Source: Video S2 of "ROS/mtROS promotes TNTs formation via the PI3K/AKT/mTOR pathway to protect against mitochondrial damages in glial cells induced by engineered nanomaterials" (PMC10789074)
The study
The authors expose cultured glial cells to three engineered nanomaterials (cobalt nanoparticles, titanium dioxide nanoparticles, multi-walled carbon nanotubes) and study toxicity and tunneling nanotubes, which are thin, F-actin-rich membrane bridges between cells that are not attached to the substrate.

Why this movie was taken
It is the cobalt nanoparticle condition in a set of live recordings that also has an untreated control and the two other nanomaterials. The cells are primary cortical astrocytes from newborn C57BL/6 mice. The red signal is DiD, a dye for cell membranes that also marks vesicles. Single panel, taken on a high content screening system; the methods give one image every 15 min for 24 h. An HH:MM clock, starting at 00:00, and a 25 µm scale bar are printed in the first frame but are absent from the last. The dose for astrocytes is not stated separately (30 µg/mL was chosen using another cell line).

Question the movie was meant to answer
During cobalt nanoparticle exposure, how do the astrocytes, any thin connections between them, and the DiD-labelled vesicles behave over time?

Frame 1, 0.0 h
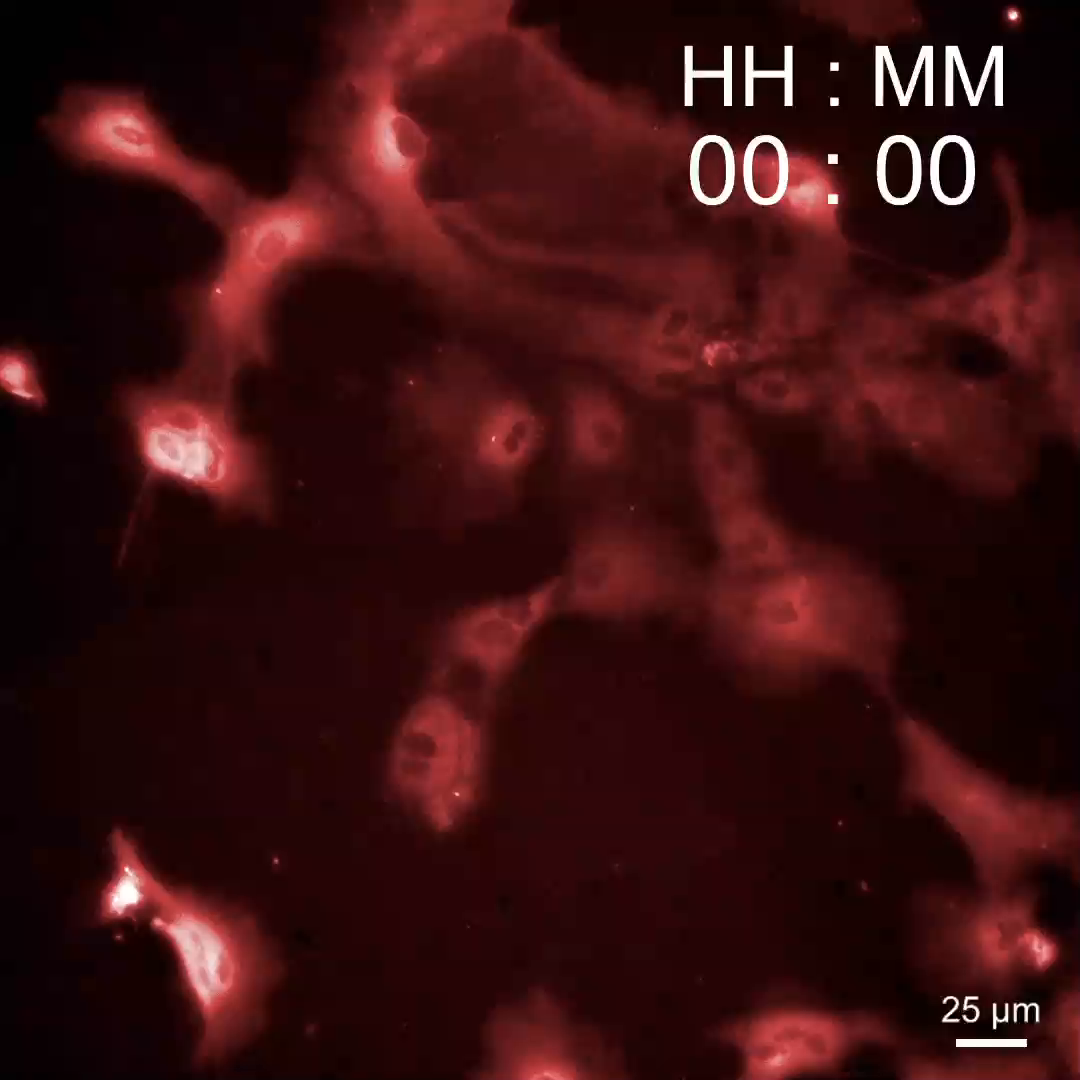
These primary mouse cortical astrocytes form a loose, branching network, mostly well spread and still attached at the start of the recording. Flat cell bodies meet through broad processes and overlapping sheets, with cell-free gaps between them. DiD inserts into lipid membranes and enters the cell as membrane is internalised, so it outlines the cells and is strongest around the nuclei, where endomembranes are dense and the cell is thickest; the nuclei stand out as darker ovals.

Astrocytes normally share ions and small molecules through gap junctions. Tunneling nanotubes, known from other work to carry vesicles and organelles, could add a longer-range route. Cobalt particles are generally endocytosed and can release Co²⁺ in acidic lysosomes, causing oxidative and mitochondrial stress. The experiment asks whether that load alters cell survival, bridges and vesicle traffic.

For now, vesicle labelling is sparse, with a few bright puncta beside nuclei and one cluster in the crowded region. A few compact, intensely labelled cells may be rounded, stressed or simply thicker. One of them extends a fine, straight process into empty space, and a faint strand seems to span a gap between two cells at the upper right. Either could be a retraction fibre or filopodium, since this view cannot show whether it is free of the substrate.

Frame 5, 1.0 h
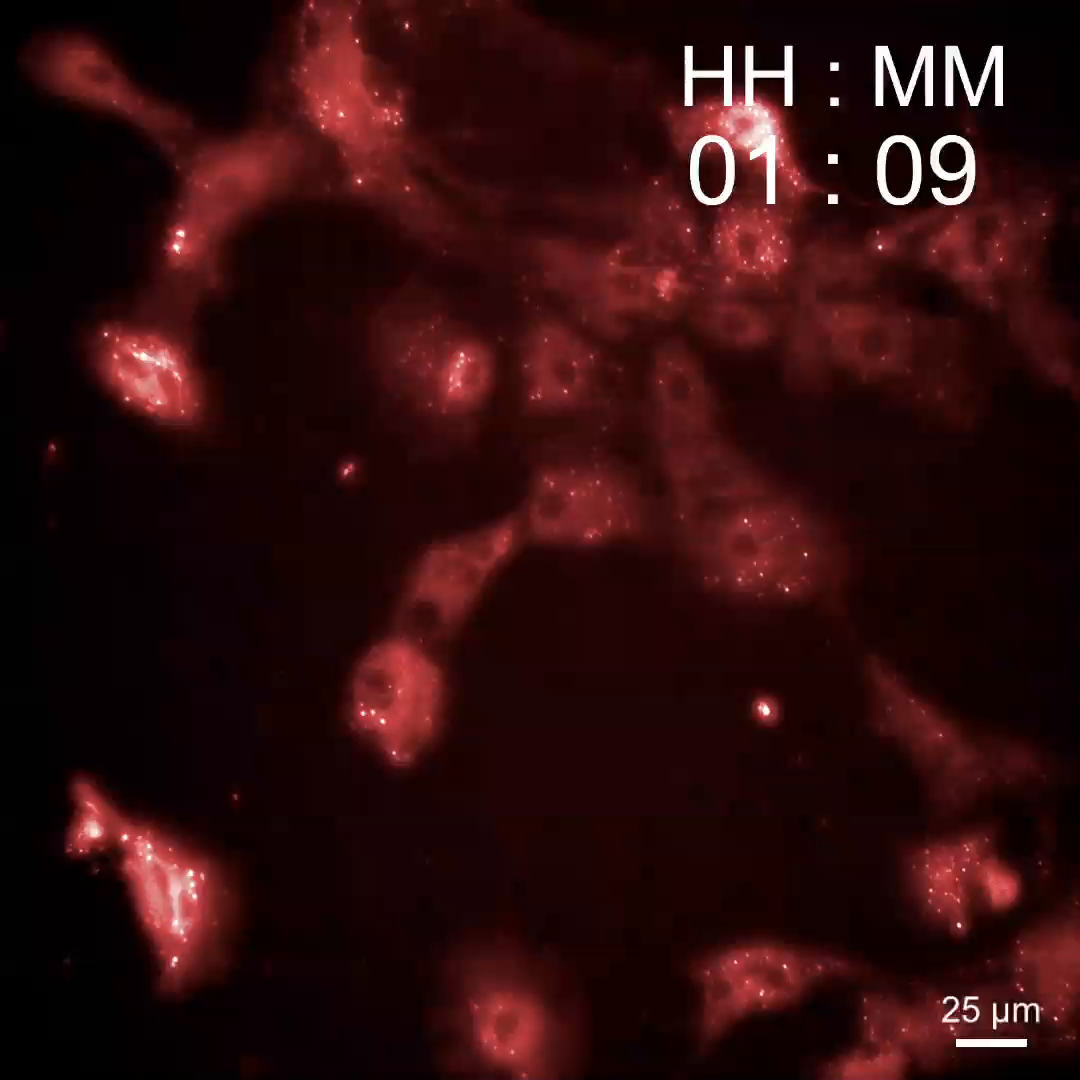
The astrocytes now show DiD in many small vesicles, consistent with labelled plasma membrane being internalised into endosomes and lysosomes. Puncta are sparse up to 00:35 and roughly double by 01:09, when they lie scattered through flat cytoplasm and clustered beside several nuclei, where late endosomes and lysosomes usually gather. The 00:52 view repeats the 00:35 image and the field is still settling, drifting by about 20 µm in all, so the apparent step covers at least half an hour and partly reflects repositioning and focus. Untreated astrocytes in the same series also gain puncta here, more weakly, so membrane turnover alone could label these compartments; cobalt uptake could add to the load, but DiD does not report particles.

The fine process on the compact cell becomes fainter by 00:17 and is gone by 00:35, without having visibly reached a neighbour; it probably retracted or left focus, so it gives no evidence of a bridge. The faint upper-right strand is no longer resolved either. Most cells remain attached and keep their broad contacts, so widespread death is not evident. Two bright bodies newly visible in cell-free gaps may be membrane fragments or dye-bearing aggregates.

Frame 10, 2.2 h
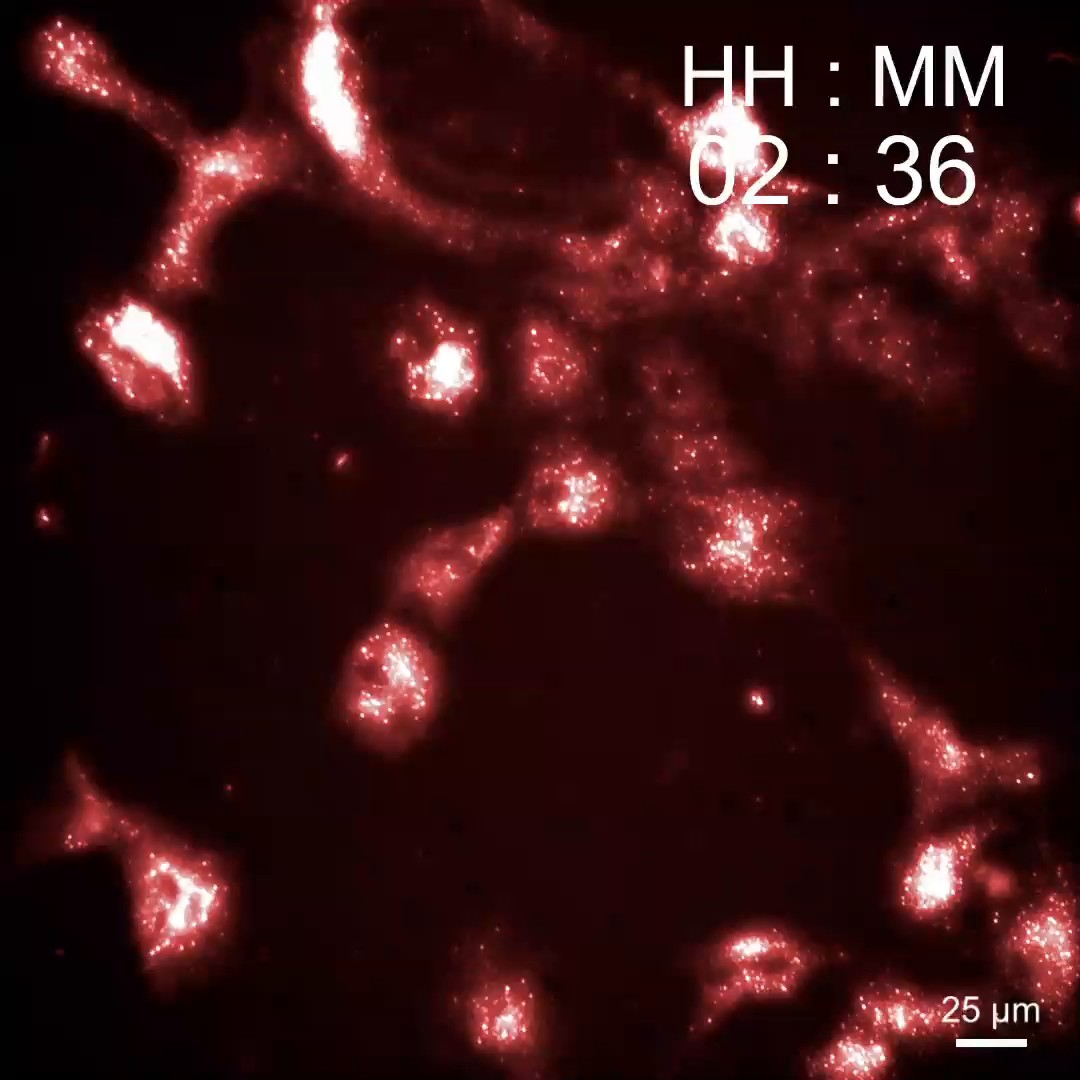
The astrocytes continue moving DiD-labelled membrane inward, and the vesicles are now gathering beside the nuclei. Puncta nearly triple between 01:09 and 02:01, with the field now still, so this rise is a genuine build-up rather than a focus shift. By 02:36 those in several central cells, previously scattered, have drawn into juxtanuclear clusters, probably as endosomes travel along microtubules toward the lysosome-rich cell centre. The 02:19 view repeats the 02:01 image, so the later jump spans about 35 minutes.

Several cells look more compact: the elongated upper-left cell narrows into an intense band, and one at lower right condenses. This may be early contraction, but dye leaving the thin cell edges for the thick centre would look similar. Untreated astrocytes in this series load DiD in the same way, so neither change needs cobalt. Saturated signal hides vesicle number.

The small, intense body touching the lower-left cell does the opposite: it steadily dims while a pale skirt of membrane appears beside it. It may be losing labelled membrane or flattening.

Most cells stay attached and no new thin bridge is resolved. A faint disc wider than the neighbouring cell appears only at 01:44. It is absent from the MitoTracker recording of this same field, and similar discs pass through a sister recording, so it is probably a floating droplet rather than a bleb.

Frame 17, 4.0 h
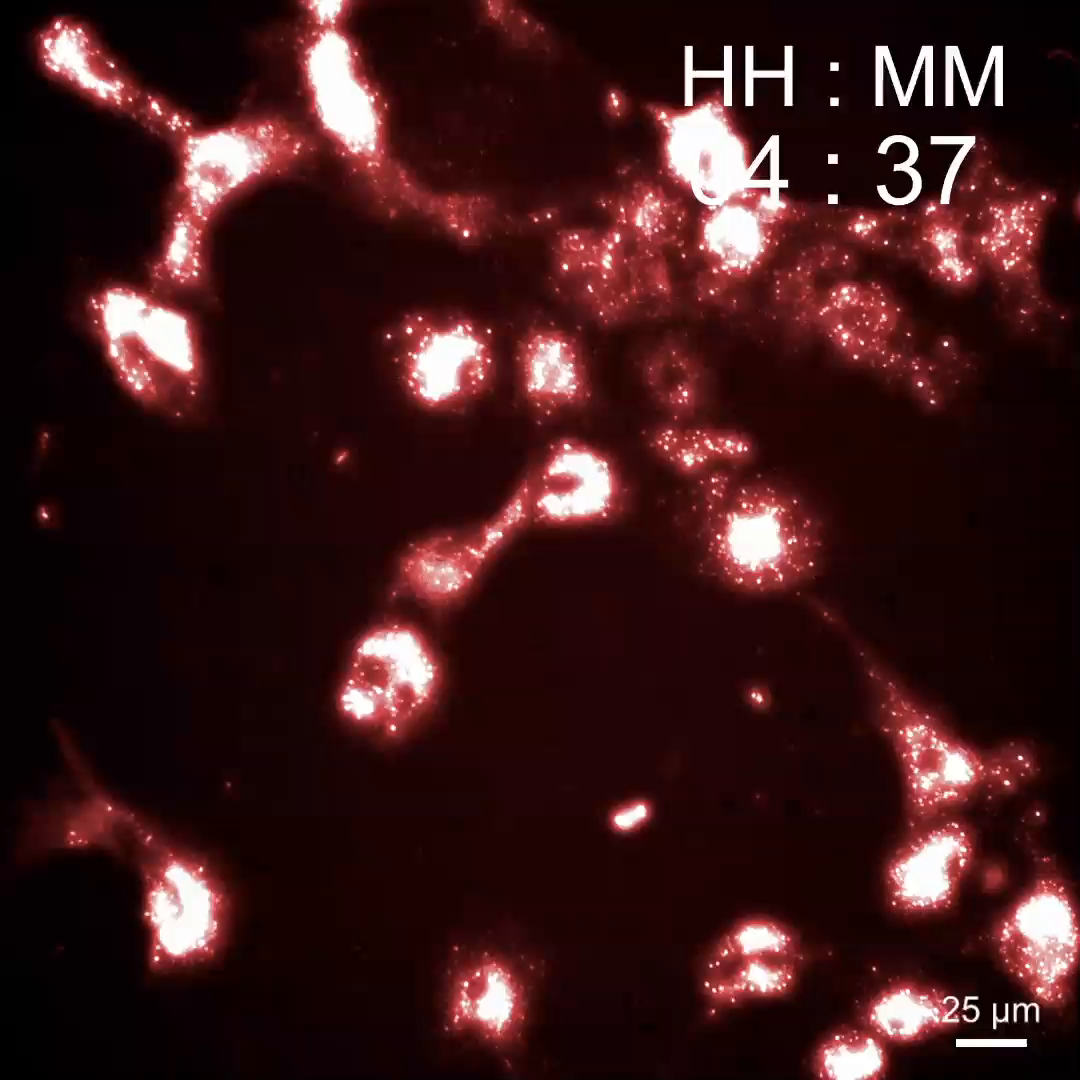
The astrocytes are packing internalised membrane into dense perinuclear stores, while DiD drains from their thin margins. Separate puncta merge into saturated masses that curve around dark nuclei, as expected if late endosomes and lysosomes keep gathering at the cell centre. The right-central cell shows this clearly: broad and speckled until 03:28, it has a compact, intense core by 04:03, with only a fringe of outlying vesicles. Some of this is relabelling rather than shrinkage, because a MitoTracker recording of the same field still shows that cell with a broad skirt. Other cells do contract: its neighbour narrows, and the lower-left cell pulls in its body, leaving slender trailing processes. The flatter upper-right cells gain puncta but compact less. Across the field the MitoTracker-labelled area shrinks only slightly in this period.

A fine strand now runs from the right-central cell to its lower-right neighbour, clearer from 02:53 onward. It lengthens the neighbour's existing tapered process, so a contact stretched as cells draw in seems likelier than a newly built tunneling nanotube; vesicle transfer is not shown.

Every large cell body remains in place, although the small bright body beside the lower-left cell has faded to a pale patch that keeps a few puncta.

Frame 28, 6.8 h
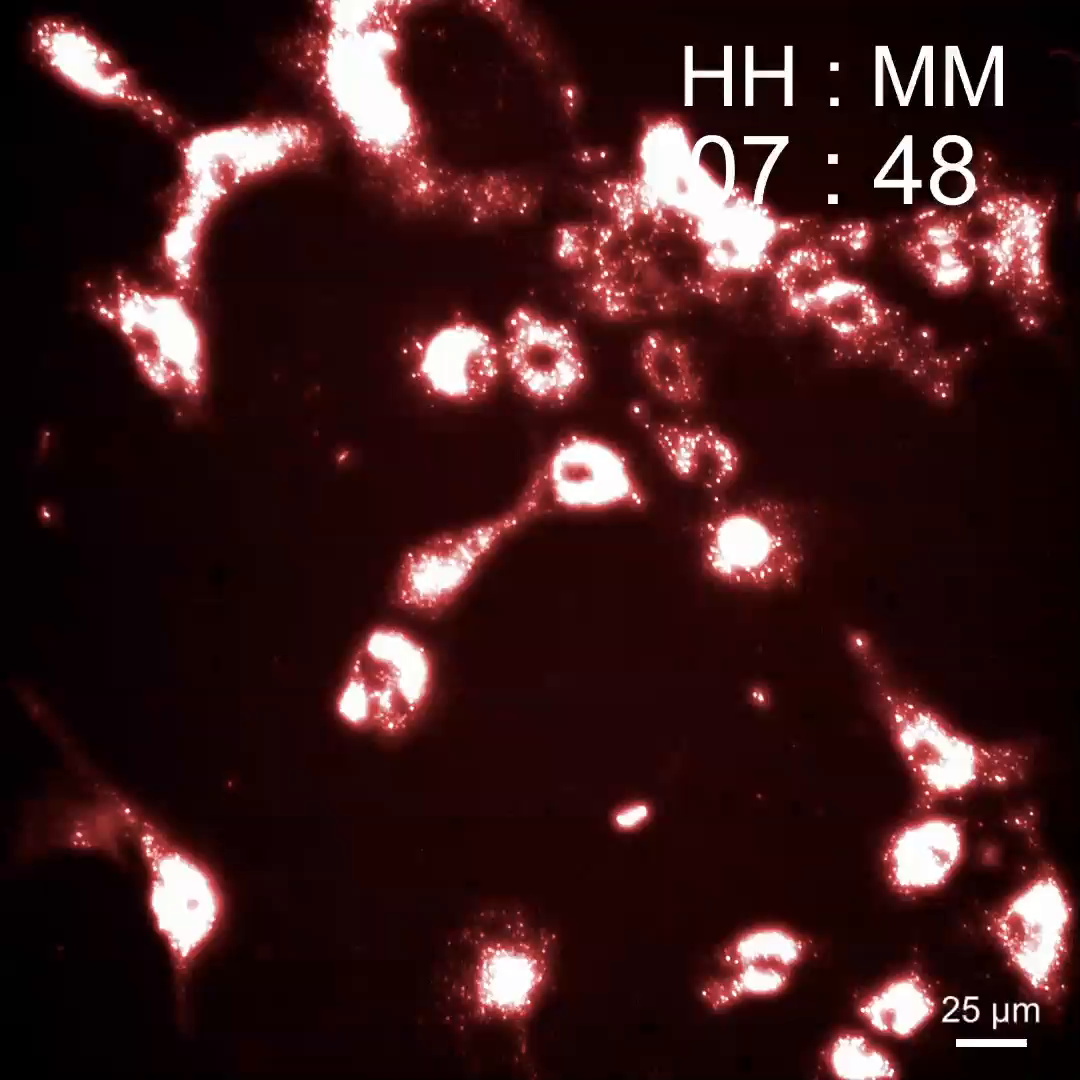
The stretched contact between the right-central cell and its lower-right neighbour carries a bright bead toward the neighbour. The bead appears at the right-central end at 05:12 and slides about 19 µm along the strand by 07:48, at roughly 7 µm per hour. Behind it the strand becomes very faint in DiD, which could suggest a break, but the paired MitoTracker recording shows an unbroken tapered process throughout, so the two cells stay linked. The bead may be a cluster of vesicles or a varicosity drawn along the process as the neighbour condenses. It is a candidate for transfer, but where its membrane came from is not shown, and it moves far more slowly than typical motor-driven vesicles.

Meanwhile, the astrocytes keep loading DiD into perinuclear endomembranes. The small central cell gradually surrounds its nucleus with a vesicle-rich ring, and the flat upper-right cells, slower until now, form similar rings. The right-central cell rounds its core further, with fewer outlying vesicles, but contraction is uneven: the bottom cell keeps a broad vesicle fringe, and the lower-left cell displays longer fine processes at both ends. Two bright upper cells seem to join, though saturation could hide a gap.

All large cell bodies remain, so stress is plausible but death is not evident. Ordinary endocytosis could still explain the vesicle build-up.

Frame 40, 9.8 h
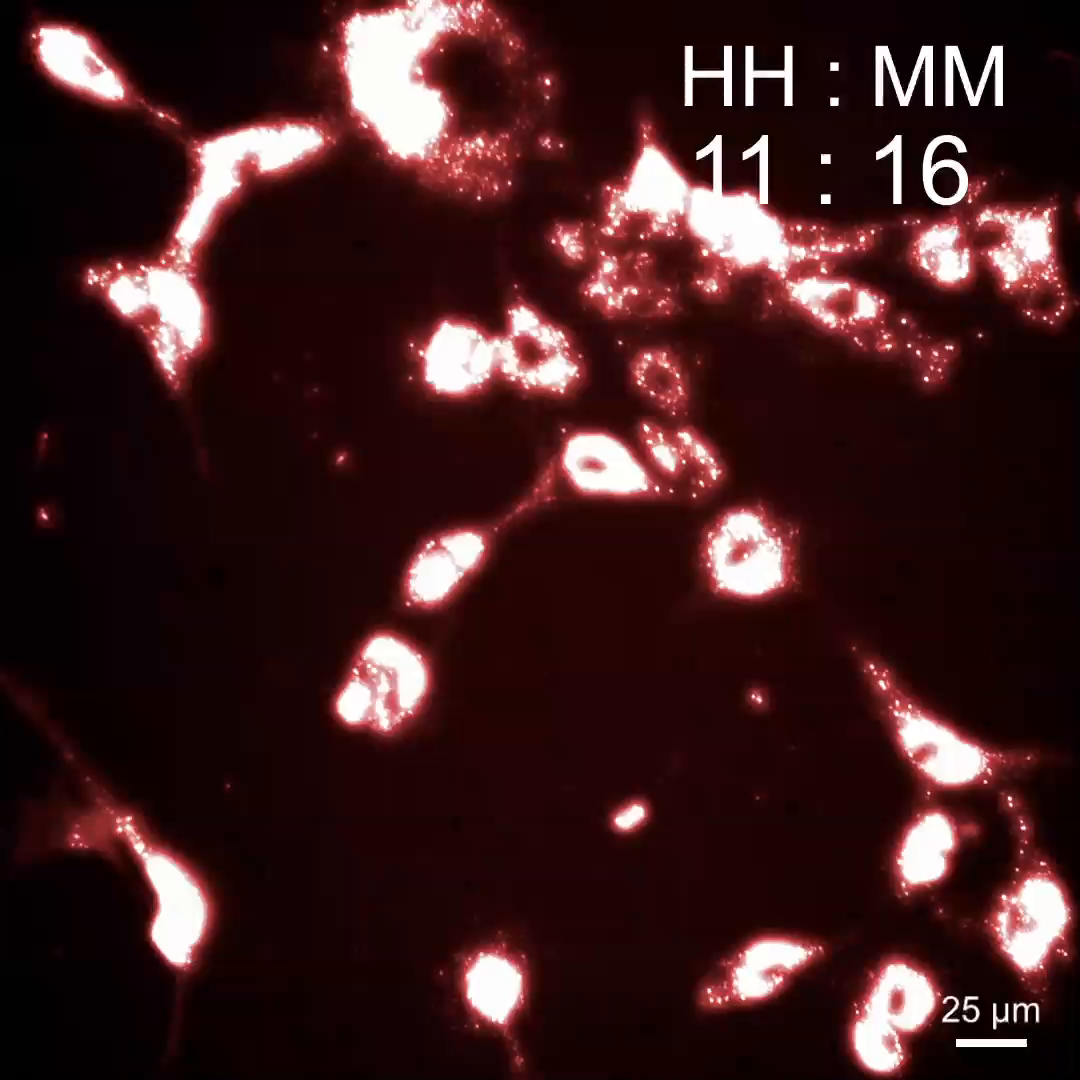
The left-hand cell below the upper chain is growing a fine process into empty space. It advances at about 5 µm per hour from 08:23, too steadily for a remnant left by a retracting cell body, so it is probably active outgrowth.

Elsewhere the astrocytes keep withdrawing, and contacts thin into strands. Between the teardrop-shaped central cell and its lower-left neighbour, a broad, vesicle-speckled process narrows from about 09:32 into a fine thread as the neighbour condenses. In the paired MitoTracker recording this process curves past the teardrop cell toward the two small central cells, so the teardrop cell may not be its partner. The upper-left pair's link thins similarly. These threads come from existing contacts, so they are probably stretched remnants, although tunneling nanotubes can also form when touching cells part (PMC13237313). A beaded strand also becomes clearer between two lower-right cells, but no vesicle can be followed across it. On the long bridge, the bead merges into the vesicle-rich base of the neighbour's process.

The bottom cell loses most of its vesicle fringe, though MitoTracker still shows a pale skirt around it. The right-central cell does the reverse: by 10:06 its core shows a dark nucleus, so its rounding was not a steady path to death. The two small central cells come into contact, while a gap opens between the bright upper cells, so their earlier joining was probably only close apposition. All large cell bodies remain.

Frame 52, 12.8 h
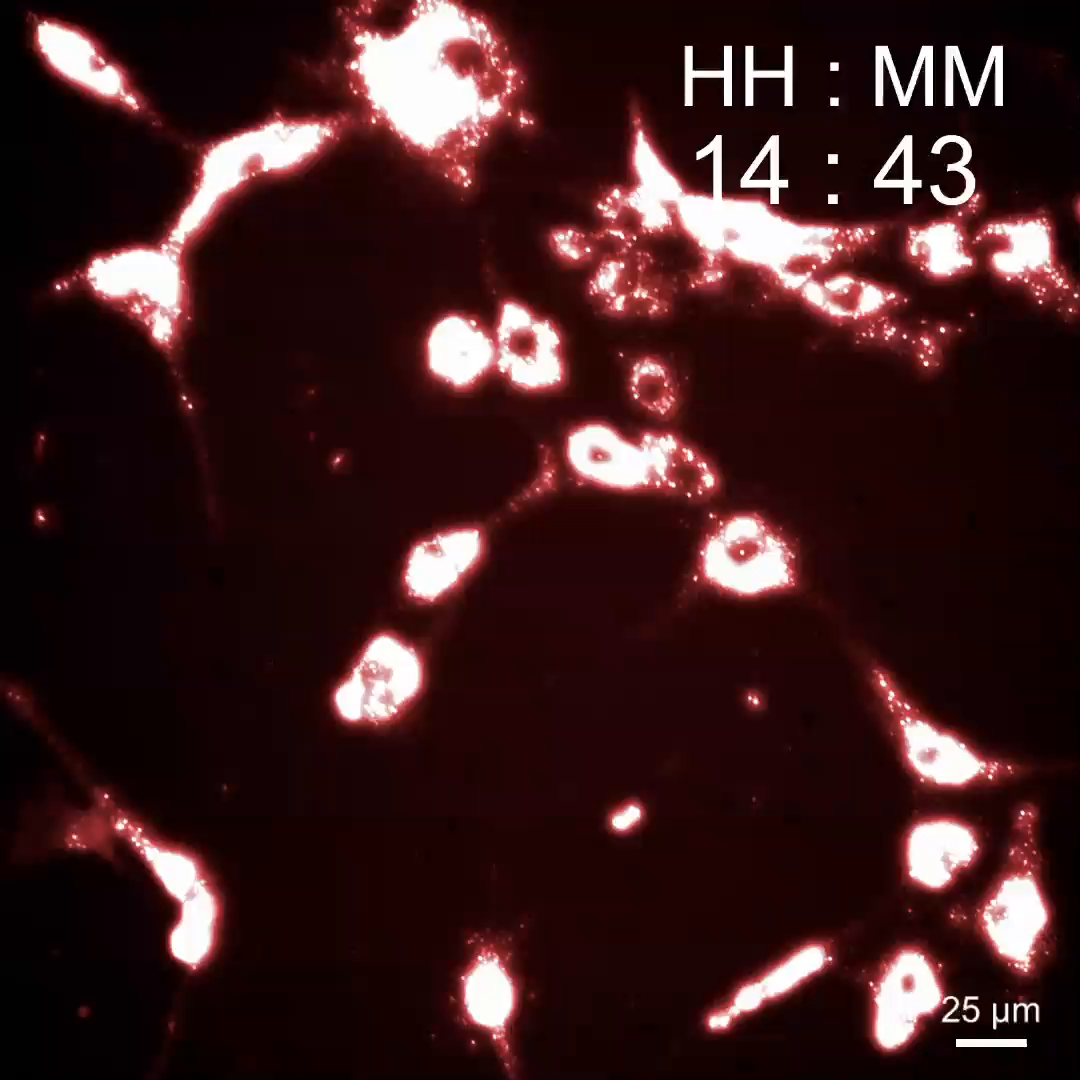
The largest upper cell now contracts. Its vesicle-rich sheet closes over a pale central area, which shrinks from about 27 µm to about 10 µm across and leaves a dense mass around a dark oval, either the nucleus or the last of the gap. The lower-right spindle cell changes faster: it narrows gradually, then collapses into a rod between 13:34 and 14:09. Retraction by actomyosin or loss of adhesion could produce this, but DiD cannot separate those causes or tie them to cobalt.

The left-hand cell keeps extending its fine process. A bright punctum moves out along it by 13:52 and then drifts back toward the cell body by 14:43. This is two-way vesicle movement within one cell, as expected of transport along microtubules, with no recipient in reach.

Contacts diverge. The beaded process between two lower-right cells shortens and thickens, leaving a gap, so it was probably withdrawing. The thread beside the teardrop cell persists as that cell loses its taper. The long bridge from the right-central cell to its lower-right neighbour becomes easier to see in DiD again; no vesicle is seen to cross. A pale round body beside one lower-right cell is drawn against it and merges with its outline by 13:34; engulfment is a guess. All large cell bodies persist, so death is still not evident.

